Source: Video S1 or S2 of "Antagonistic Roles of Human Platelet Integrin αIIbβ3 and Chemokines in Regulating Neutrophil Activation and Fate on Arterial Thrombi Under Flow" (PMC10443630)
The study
The authors perfuse human blood through a flow chamber over collagen spots to form platelet thrombi, then examine how leukocytes, mostly neutrophils, attach, move and become activated there, using inhibitors, blocking antibodies and patient blood.

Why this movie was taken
It is one of a pair following calcium in leukocytes on type III thrombi, which are formed with tissue factor and coagulation. One movie is untreated (control); in the other the thrombi were post-perfused with iloprost (10 nM), a platelet inhibitor that raises cAMP. No label in the frames says which this is. Single panel: bright-field (grey) overlaid with fluorescence of Fluo-4, a calcium dye loaded into the leukocytes (brighter when calcium rises); it appears blue in the frames shown, probably a pseudocolour. The recording is stated as 10 min; the methods give one image per 5 s, but the file's frame count does not match this exactly. Image size 213 x 213 µm; no printed clock or scale bar.

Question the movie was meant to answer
How do calcium levels and positions of individual leukocytes on and around the thrombi behave over time in this condition?

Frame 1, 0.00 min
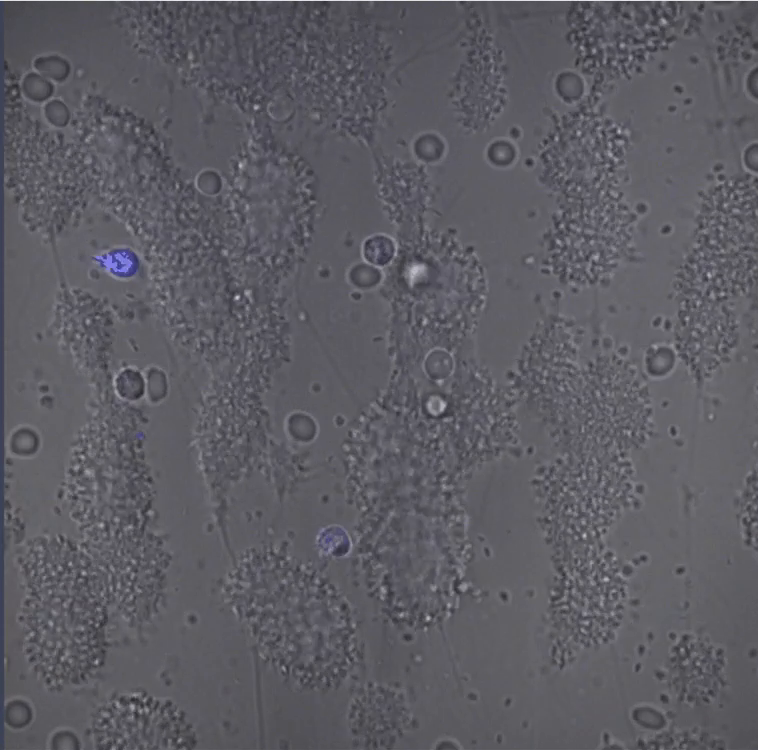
Human platelets have built thrombi on collagen, packing into granular aggregates with single platelets scattered between them. Because tissue factor and coagulation were present, the fine strands trailing from several aggregates are probably fibrin, drawn out along the flow. From other work, activated platelets in such thrombi expose P-selectin, which binds PSGL-1 on neutrophils, and release chemokines such as CXCL7. Together with integrin Mac-1 binding to platelet GPIb and fibrinogen, these signals can slow a neutrophil, raise its cytosolic calcium, and make it polarise and crawl. The experiment asks how calcium and position evolve in each cell, either with untreated thrombi or after iloprost, which raises platelet cAMP and should dampen platelet signalling. The frame cannot tell us which.

The leukocytes, probably mostly neutrophils, already differ in state. One, in a gap beside a thrombus, has very high Fluo-4 signal and a teardrop shape, its tapered end pointing away from the aggregate. That end lies across the apparent flow axis, so it may be a uropod rather than a drag-induced tether. A rounder cell against a lower thrombus has modest calcium, and two round, granular cells, each beside a smooth red cell, have little. Calcium activation is therefore cell-by-cell, not uniform.

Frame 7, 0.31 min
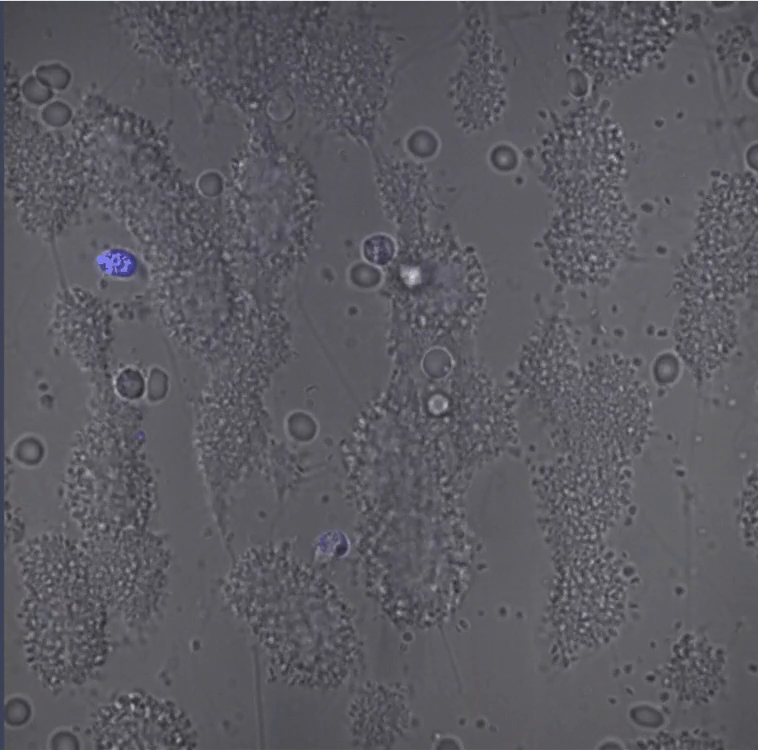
The high-calcium leukocyte is remodelling its cell body while its Fluo-4 signal stays very high. Over about 20 s its narrow point shortens and fills out into a blunt end, and the opposite edge draws back slightly from the thrombus. Calcium can promote actomyosin contraction and turnover of the cortex and integrin adhesions, so this probably reflects contraction with local spreading. The bright patches inside it may be display saturation and do not map calcium stores.

This quick rounding-out weakens my uropod reading: the point could equally have been a short-lived protrusion, and the cell has not yet travelled far enough to show which end leads.

The leukocyte beside the lower thrombus keeps modest calcium but changes outline and shifts slightly along the aggregate edge. The two low-calcium cells remain round and in place, and the thrombi hold together. So far, strong calcium elevation is sustained in one cell without spreading to its neighbours.

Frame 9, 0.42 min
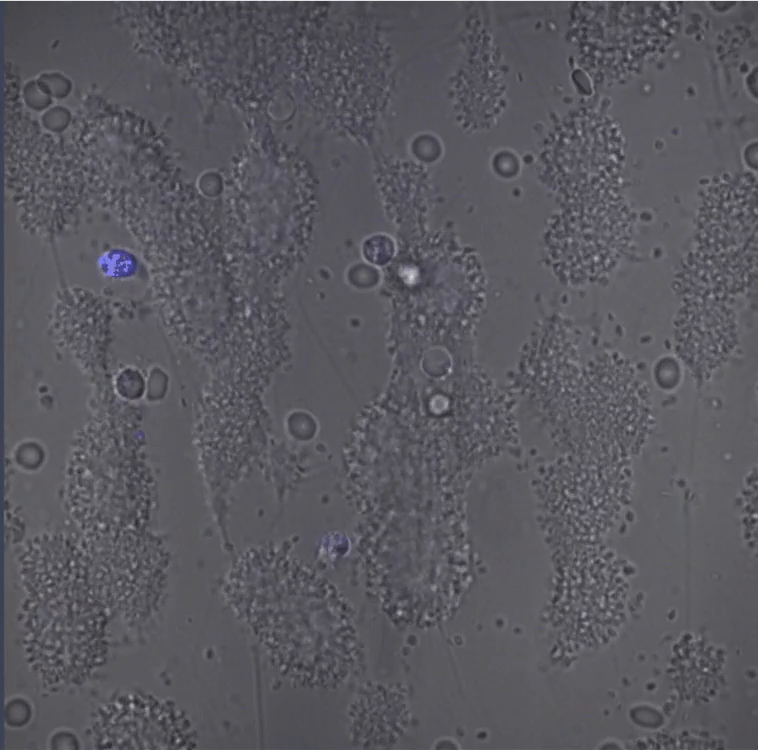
The high-calcium leukocyte continues to round up, and its calcium does not recover over these few seconds. Its blunt end, facing away from the thrombus, broadens and pulls in by a fraction of a micrometre, while the side nearest the aggregate holds its place. The cell is therefore remodelling in place, not crawling, which suggests its adhesions hold while the cortex contracts. Fluo-4 stays very high throughout; sustained elevation like this would fit continued calcium entry after store release, though dye signal alone cannot separate the two. The larger brightest patch may only reflect display clipping.

The leukocyte beside the lower thrombus shifts its internal texture and outline slightly, with calcium still modest and little net movement. The two round cells stay quiet. A red cell between two upper-right aggregates turns edge-on while remaining there, so it is probably loosely held and being tilted by flow, unlike the firmly seated leukocytes.

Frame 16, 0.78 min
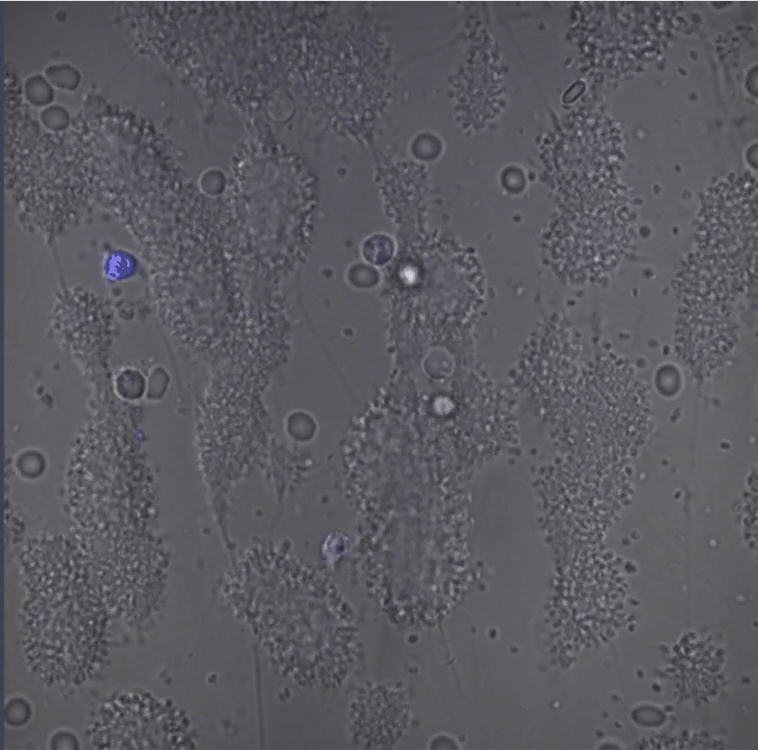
The high-calcium leukocyte keeps contracting toward the thrombus without advancing. Its far end withdraws by about 1.5–2 µm, while the side nearest the aggregate stays put, so the cell body shortens and becomes compact. This supports a held adhesion on the thrombus side with actomyosin pulling in the rest. A thin, weakly fluorescent fringe with small corner points remains along the withdrawn edge, perhaps a ruffle or membrane left at old attachment sites.

Its calcium remains high, but the brightest Fluo-4 area shrinks by about a third. Rounding up should thicken the cell and brighten it, so a slight calcium decline is plausible.

The leukocyte by the lower thrombus pulls in from a broad, rounded body to a smaller tapered one, and its Fluo-4 has now fallen to roughly half its starting level. A cell that gathers itself up should not dim for that reason, so its calcium has probably eased, unless the body has lifted from focus. The two round cells stay quiet. Nearby red cells swivel or drift only a few micrometres, so local flow is probably very slow, or they are held.

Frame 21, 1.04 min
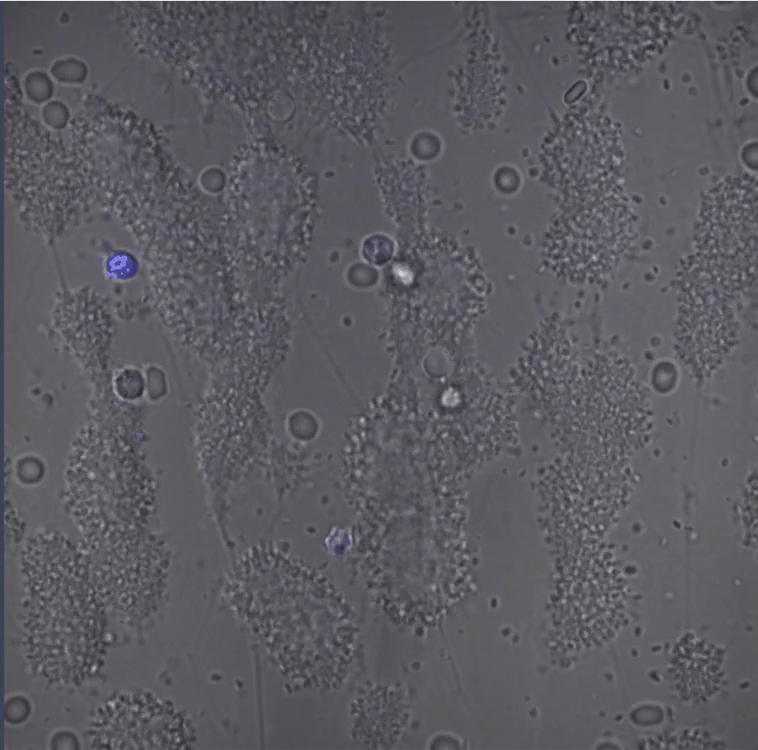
The leukocyte beside the lower thrombus retracts and advances slightly. Its trailing taper, present at first, is gone by about 0.94 min, leaving a compact, lobed body 1–2 µm further along the aggregate edge. That fits a short protrude-and-retract cycle, with rear contraction following new attachment, while Fluo-4 stays modest.

The high-calcium cell finishes rounding up: its corner points pull in and its outline becomes nearly circular, with no net travel. Fluo-4 remains high, and the brightest area changes shape without shrinking further, so the slight calcium decline I suggested earlier gains no support. The cell probably keeps a small adhesion while cortical tension rounds the rest.

Two highly refractile bodies on the central thrombus become active after about 0.94 min: the upper elongates and the lower shifts about 3 µm. They may be leukocytes above the focal plane, crawling on platelets, but they lack clear Fluo-4 signal, so their identity and calcium state are uncertain. The thrombi stay intact.

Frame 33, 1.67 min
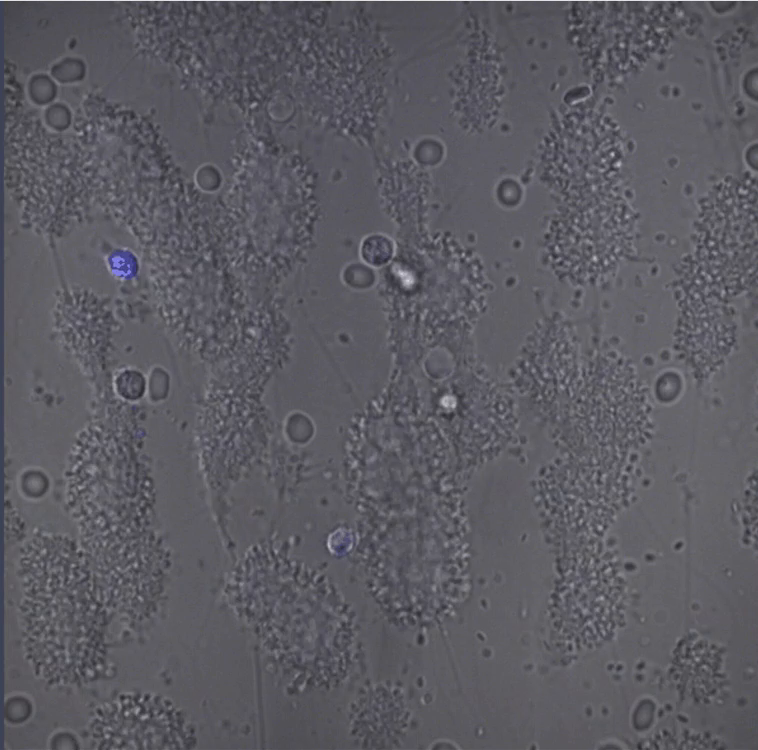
The leukocyte beside the lower thrombus completes its contraction phase. Its lobes are drawn in, leaving a nearly round, smooth-edged cell about 0.5–1 µm closer to the aggregate by 1.67 min, while Fluo-4 stays modest. Cortical tension has probably absorbed the small protrusions; the cell remains attached but is not making directed headway.

The high-calcium cell is not finished remodelling, as I thought: its outline becomes more angular again, and its far side draws in by just under 1 µm while its thrombus-facing edge barely advances. Its contact still seems to hold. Fluo-4 remains high, and the brightest patches rearrange without a clear fall, so calcium has now stayed raised for over 1.5 min with little travel.

On the central thrombus, the upper refractile body lengthens along the apparent flow axis, but the lower one shifts and returns, which weakens my crawling interpretation; it may be rocking on a loose attachment. The two quiet leukocytes stay round with low calcium, and the thrombi remain intact.

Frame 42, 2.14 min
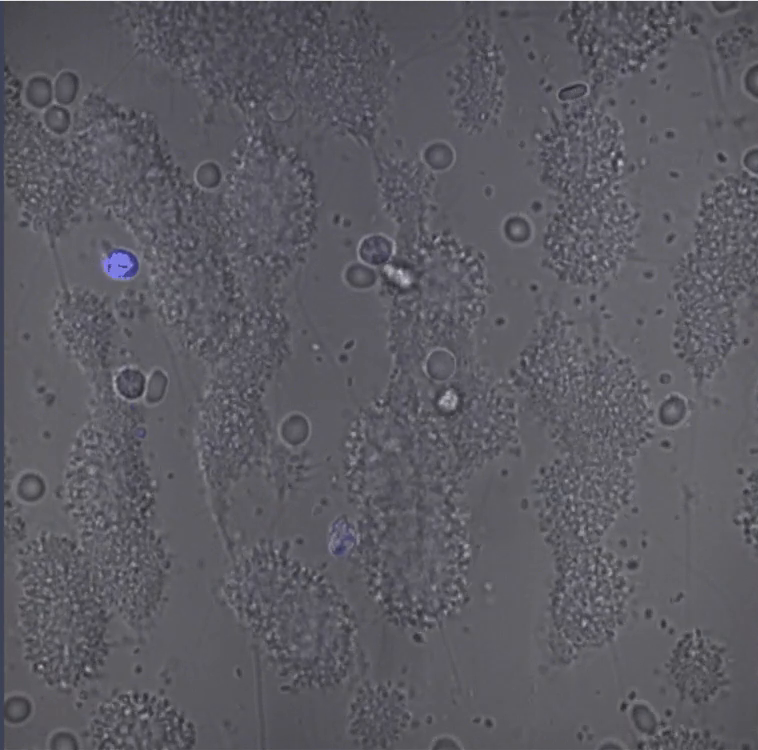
Both responsive leukocytes switch from contraction to spreading, almost entirely between 1.88 and 1.98 min, then largely hold their new shapes. Beside the lower thrombus, the previously round cell lengthens along the aggregate edge from about 8 to 11 µm and loses its refractile rim, suggesting that it has flattened. Actin-driven protrusion with new integrin contacts would do this. Its Fluo-4 rises by about a quarter as it spreads, though it remains far below the high-calcium cell.

The high-calcium cell pushes its far side outward by about 2 µm while its thrombus-facing edge stays put, reversing the earlier withdrawal, so it was not settling into a contracted state. Its brightest Fluo-4 area nearly triples, filling most of the body. Spreading should thin a cell and dim it, and the faint haze over the platelets does not change, so a real calcium rise on an already high level is likely. Because both cells change together, a missing image may exaggerate the speed.

The two quiet leukocytes remain round with low calcium, so the response is still cell-specific.

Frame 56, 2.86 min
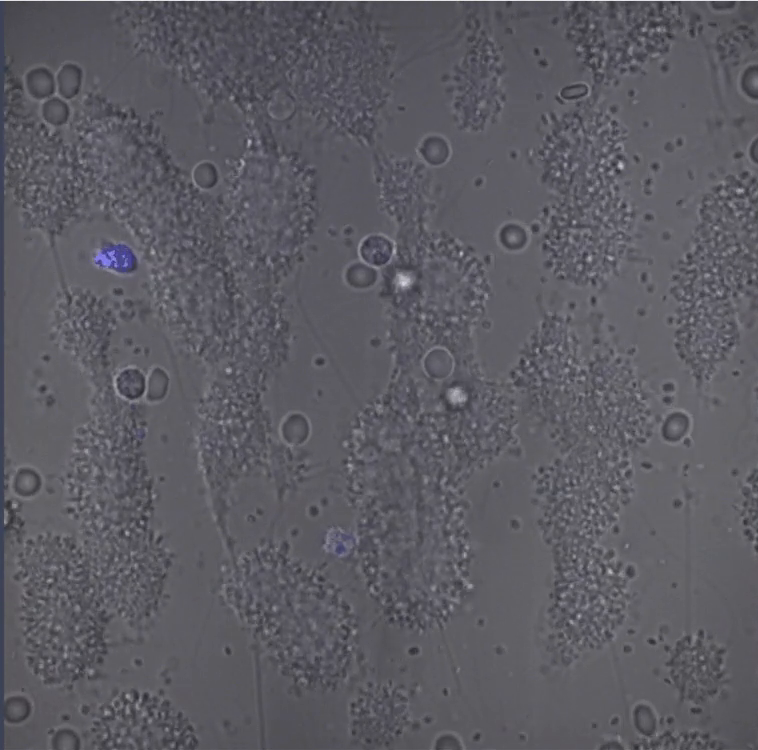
The high-calcium leukocyte re-polarises, again pushing a protrusion away from the thrombus. From a rounded body, it grows a tapered tip that is narrowest around 2.50–2.60 min, then widens into a blunt front. The far edge gains about 2.5 µm while the thrombus-facing edge barely moves and the body slides 1–2 µm sideways. Repeated extension on this side suggests a persistent actin-driven front with weak rear release, so the cell probes more than it crawls. Its brightest Fluo-4 area shrinks progressively, mainly from the thrombus side, consistent with a partial calcium decline from a still high level, although thinning of the cell could contribute.

The leukocyte beside the lower thrombus reverses its spreading: it shortens from about 11 to 8–9 µm, briefly extends away from the aggregate near 2.76 min, then compacts. Calcium stays modest, so this shape cycling needs no strong sustained elevation.

The two quiet leukocytes do not respond. The upper refractile body becomes compact, so its elongation was reversible.

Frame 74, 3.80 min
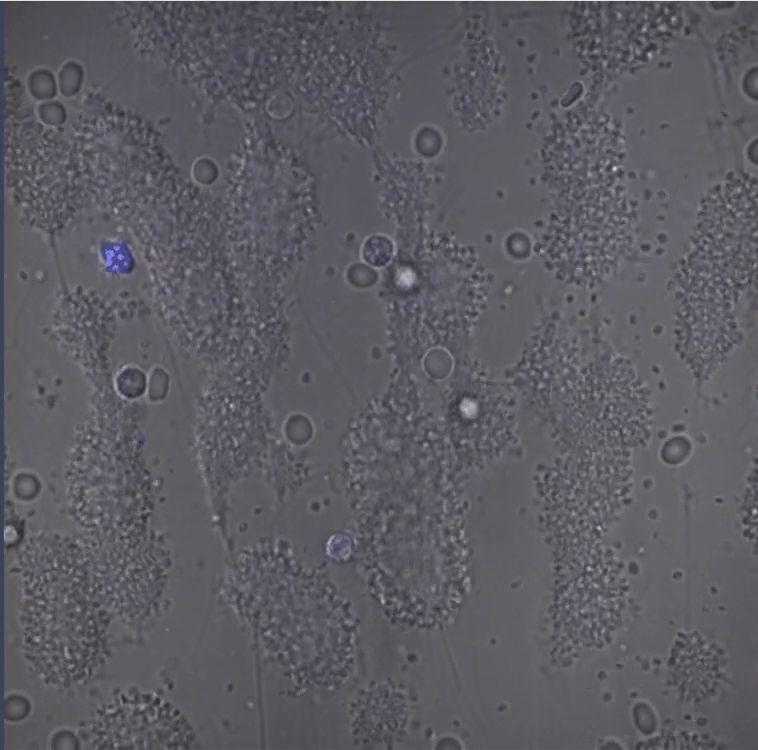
The high-calcium leukocyte withdraws the front it had just extended, showing that this protrusion, too, failed to become lasting forward movement. From about 3.3 min it tilts and shortens, and by 3.80 min its far edge has pulled back roughly 2 µm, leaving a compact, angular body. Its thrombus-facing side also draws back by about 1 µm, so the contraction is no longer anchored on that side alone. The pale fringe and fine projections around it are probably retraction fibres, left where adhesions resist actomyosin contraction. Fluo-4 stays well above every other cell, but its brightest area shrinks by roughly another third and breaks into small patches. Contraction should thicken the cell and brighten it, so calcium has probably kept declining from its peak near 2 min.

The leukocyte beside the lower thrombus rounds up and regains a refractile rim, with modest calcium.

The lower refractile body moves about 5 µm over the thrombus in small steps. About 3.6 µm of this is along the flow, the way the freely drifting red cells go, so drag may supply that part. The equal shift across the flow is not shared by the red cells, which revives slow crawling over my rocking reading. It shows no clear Fluo-4 signal, as does another refractile body that appears at the field's edge. The two quiet leukocytes stay round and low in calcium.

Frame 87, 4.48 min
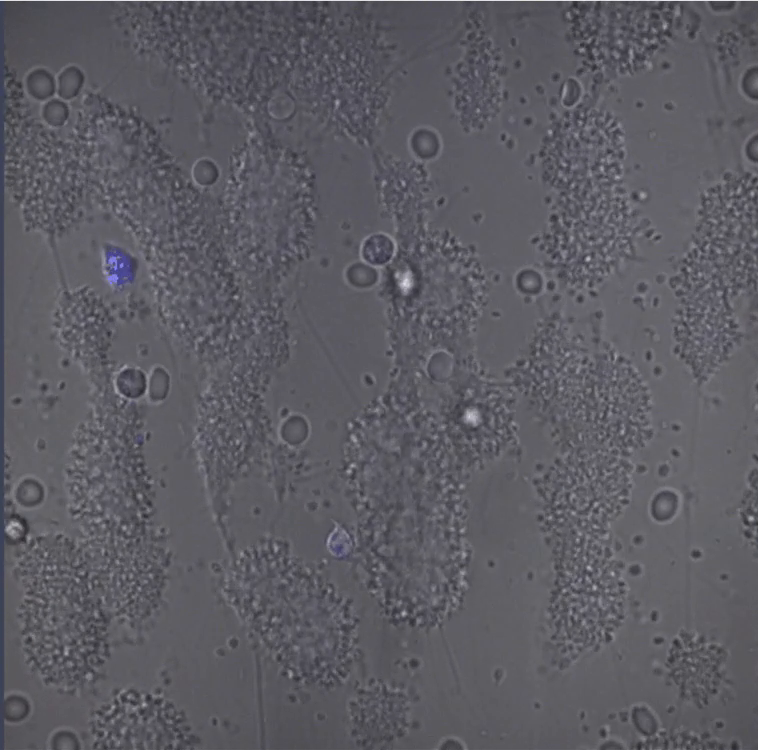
The high-calcium leukocyte finally converts shape change into crawling, in a new direction. It stops probing away from the thrombus and extends parallel to the aggregate edge: the new front advances about 2 µm by 4.17 min and nearly 2 µm more by 4.38 min, and the opposite end draws in mainly after 4.17 min. That protrude-then-retract order suggests rear adhesions now release, giving roughly 3 µm of net travel. My earlier view that the side away from the thrombus was a persistent front was wrong. Fluo-4 stays high, so sustained calcium does not prevent polarity from turning; its brightest areas dip near 4 min, then regroup without an overall change.

Two freely drifting red cells move 11–16 µm in the same direction, so weak flow may bias this cell. However, the leukocyte beside the lower thrombus shifts 1–2 µm the opposite way and grows a tapered tip, mainly from 4.27 min, with modest calcium, which favours active motility there.

The lower refractile body moves 2–3 µm, mostly downstream with the red cells, then pauses, so this part of its path need not be crawling. The two quiet leukocytes remain round with low calcium.

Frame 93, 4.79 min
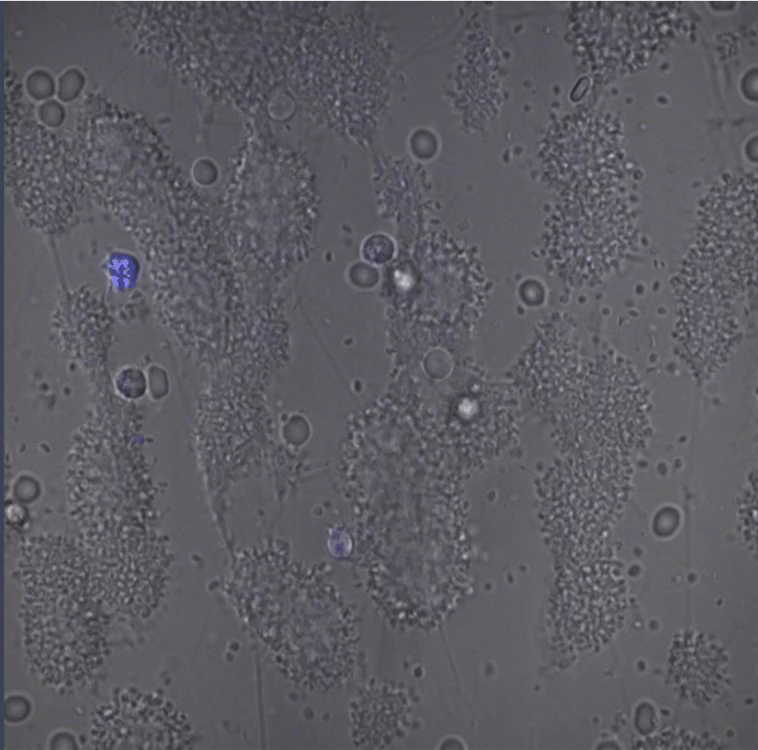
The high-calcium leukocyte completes the crawling step it had begun by pulling in its trailing end. That end gradually draws in by about 2–3 µm while the front gains little, and by 4.74 min a squarish, compact body remains. The side away from the thrombus also retracts by about 2 µm, leaving a pointed remnant that is probably a retraction fibre on a surviving adhesion. The sequence supports rear release by actomyosin contraction. The brightest Fluo-4 area expands in the last two frames, consistent with a modest calcium rise, though cell thickening could contribute.

The leukocyte beside the lower thrombus withdraws its tapered tip into a smooth oval after about 4.64 min, with calcium still modest, so that protrusion also failed to become sustained travel.

The refractile body at the field's edge jumps 7–8 µm against the general flow at 4.58 min, touches a red cell, then falls back about 3 µm by 4.74 min. That is too fast for ordinary crawling. The lower refractile body and nearby red cells also swing 1–2 µm upstream at 4.58 min, so a brief slackening or reversal of flow, acting on a loosely held body, probably explains it. The quiet leukocytes remain round and low in calcium.

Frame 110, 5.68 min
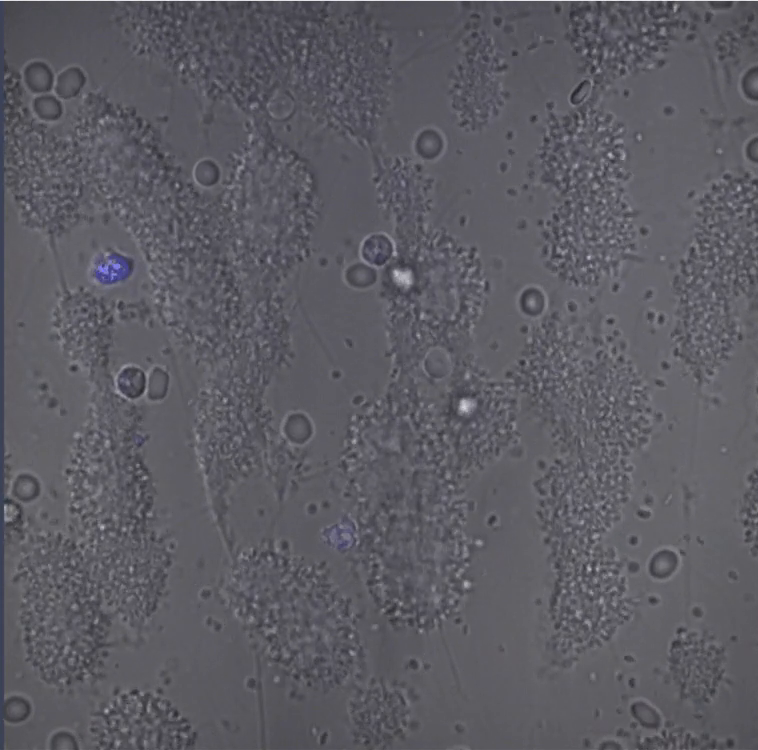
The high-calcium leukocyte turns again and crawls away from its neighbouring thrombus, this time moving its body. It stays squarish with a ragged outer fringe until 5.36 min, then elongates quickly by 5.52 min. Its outer edge gains about 4–5 µm overall, while its thrombus-facing edge follows by only 1–2 µm and a flank draws in. New actin-driven protrusion has probably gained adhesion there while inner contacts partly release. I dismissed this side as a front too firmly: it is recurrent, though not persistent. Fluo-4 remains high while its brightest patches shrink somewhat, so a slight calcium decline or cell thinning is possible. Raised calcium therefore accompanies both stalling and movement.

The leukocyte beside the lower thrombus respreads from a smooth oval. It loses its refractile rim by about 5.10 min, broadens from roughly 7 to 10 µm with angular projections, and shifts 1–2 µm along the aggregate. Its calcium remains modest.

The two quiet leukocytes stay round with low calcium, and the refractile bodies on the central thrombus barely move.

